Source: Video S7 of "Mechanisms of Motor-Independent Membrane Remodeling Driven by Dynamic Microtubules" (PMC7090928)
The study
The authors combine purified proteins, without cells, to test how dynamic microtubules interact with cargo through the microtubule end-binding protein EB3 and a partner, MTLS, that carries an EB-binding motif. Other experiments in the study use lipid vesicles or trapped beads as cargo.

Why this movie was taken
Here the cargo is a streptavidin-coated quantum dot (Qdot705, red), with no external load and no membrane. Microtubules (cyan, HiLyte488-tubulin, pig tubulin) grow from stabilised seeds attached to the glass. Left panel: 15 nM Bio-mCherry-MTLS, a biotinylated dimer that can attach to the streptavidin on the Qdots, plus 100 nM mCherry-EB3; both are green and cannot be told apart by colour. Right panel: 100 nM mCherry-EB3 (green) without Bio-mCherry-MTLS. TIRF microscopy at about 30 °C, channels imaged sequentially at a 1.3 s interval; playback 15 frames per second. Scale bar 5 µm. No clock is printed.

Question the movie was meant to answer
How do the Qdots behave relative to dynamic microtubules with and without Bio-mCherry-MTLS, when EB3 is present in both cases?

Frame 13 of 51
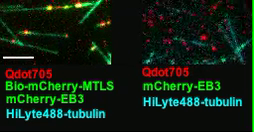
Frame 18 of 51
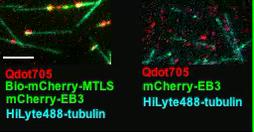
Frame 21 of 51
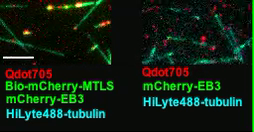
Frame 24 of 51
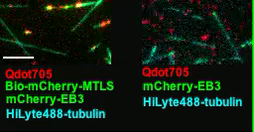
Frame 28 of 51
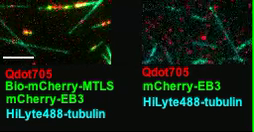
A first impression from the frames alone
Possible tip-to-tip transfer of one Qdot, with the donor microtubule swinging toward the acceptor. In the frames, the first tip carries a Qdot through frame 16. By frame 18 that microtubule has swung toward its neighbour and its tip is bare. By frame 19 the neighbour's previously bare tip, roughly a micrometre away, carries a Qdot and advances with it through frame 22, while the first microtubule is already shortening. Inference: a Qdot with several MTLS dimers could hold EB3 on two growing ends at once, bridging them briefly, and then stay with the end that still offers fresh EB sites. The swing could be the bridge pulling or just thermal bending that brought the tips close. Neither tip shows the Qdot in frame 18, so detachment followed by an unrelated capture remains possible. If it is a transfer, the two tracking episodes come from one particle, and multivalent cargo can choose between ends.

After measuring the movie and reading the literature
Possible particle hand-over between neighbouring microtubule tips
In one event, a glowing particle riding a growing microtubule tip vanished as that microtubule swung toward a neighbour, and a similarly bright particle then appeared on the neighbour's tip, but the tips were never seen to touch and the movie cannot show it was the same particle.

Not tested, because the data are absent: the Qdot's path between f16 and f19, particle identity, and repetition. This is one event.

A quantum dot carrying the EB-binding protein MTLS rides a growing microtubule tip while EB3 is present. Did one such particle pass from a tip about to fail to the growing tip beside it?

The sequence is real. The donor tip carries a Qdot in 11 of 11 distinct images to f16. In f18 the donor is still full length but has swung about 0.7 µm toward its neighbour, and both tips are near bare-tip brightness: 344 and 299, against baselines of 80-504 and Qdots near 1,100. In f19 the neighbour carries a Qdot of similar brightness and the donor is shortening. The neighbour keeps it at the tip through f22; from f25 a Qdot sits further back on that shaft.

Two findings favour a physical link. The swing is outside 18 other donor angles (3.0-6.0°, f18 -2.7°), and its 7.4° step is about twice the largest on two other microtubules (3.5° and 3.9°). It preceded one of two donor catastrophes. And an unrelated arrival at this tip in the window has only a crude 5% chance.

Three findings oppose direct hand-over. First, time: compared with the Fig. 7B kymograph, one distinct image is about 5.6 s (inference), so about 11 s separate the last donor image from the first acceptor image, ample for release and capture. Second, geometry: the tips are 1.27 µm apart in f18, and the donor, pivoting on its seed, falls 0.64-1.00 µm short, far more than a Qdot with linkers spans (established knowledge). A dim tapered end or a bending acceptor could narrow this. Third, in the kymograph the Qdot and outer filament leave the line together, and on the filament's brief return no Qdot is evident, which fits free movement better than a held bridge.

Brightness cannot identify the particle, since another spot varies about six-fold. I judge about 45% unrelated capture, 30% the same Qdot through solution, 20% direct hand-over, 5% other. What is seen is loss, swing and gain; the cause of the swing and the route are inferred.

The paper plots the donor's track but not the neighbour. The nearest opened result is end-to-side transfer of Ndc80C nanobeads (PMC8050843). Tip-to-tip passage of EB cargo was not found in these limited searches. The full-rate Qdot channel between f16 and f19 would largely settle it.

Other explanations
Direct tip-to-tip hand-over through a bridging Qdot, about 20%. For: 1 of 1 event has loss, swing toward the neighbour and gain in consecutive distinct images; the swing is about twice the largest step on two other microtubules; the bend needs only about 0.1 pN (inference, assuming about 3 mm persistence length), within the forces in Fig. 7G. Against: 1.27 µm gap in f18, reach shortfall at least 0.64 µm, tip signals in f18 near bare-tip level, brief return of the donor to its line. A dim tapered end or bending of the acceptor could close part of the shortfall.
Swing thermal, or release from weak contact with the glass: possible; cause untested, and plain thermal bending is strained by the 7 SD.
Qdot present but dark or out of the TIRF field in f18: possible, as signals vary several-fold; would not decide the route.
Compression or repeated-frame artefact: rejected for the main sequence, since the spots persist over several distinct images; about 5% is left for anything else.

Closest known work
PMC8050843 (opened, passages) is nearest: Ndc80C nanobeads pass from a shortening microtubule end to the side of a crossing microtubule (83% without Dam1C, n=35); direct with Dam1 phosphomimic mutants. Same: a multivalent particle changes microtubule. Differs: end-to-side, visible crossing, kinetochore proteins, many events. What would be left as new is passage between two EB3-decorated tips, which is not demonstrated here.
PMC7090928 (source, opened): single-tip EB3/MTLS Qdot tracking.
PMC9859758 (opened, passages): multivalent +TIP body kept on chosen microtubule ends; no tip exchange in passages read.
PMC6831992 (opened, passages): actin zippering along microtubules by Gas2L1; no tip-to-tip cargo exchange in passages read.
PMC10684343 (not opened; abstract opening only): model of multivalent cargo drifting toward stronger binding.

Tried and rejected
A faint red/blue streak between Qdot and neighbour tip in f16 (mean R 25-27, random-segment p99 22.8, joint frequency 0.0043) favours a link if real, but green, where tubulin would show, is flat, and it was one of 19 offsets in four frames: not used. Brightness as identity: rejected, one spot varies about six-fold. Donor comet loss in movie pixels: inconclusive; tip G-B stays at 18-20 in f16 and f18, which does not support an earlier comet loss. 'Ordinary fluctuation' as the cause of the swing: not supported by two other microtubules, though these differ in length and attachment. Acceptor tip fits in f10-f19 were poor, so the tip was placed by eye, about 1 px error. Right panel: no Qdot steadily tracking a tip in 16 stills, so it cannot test transfer.

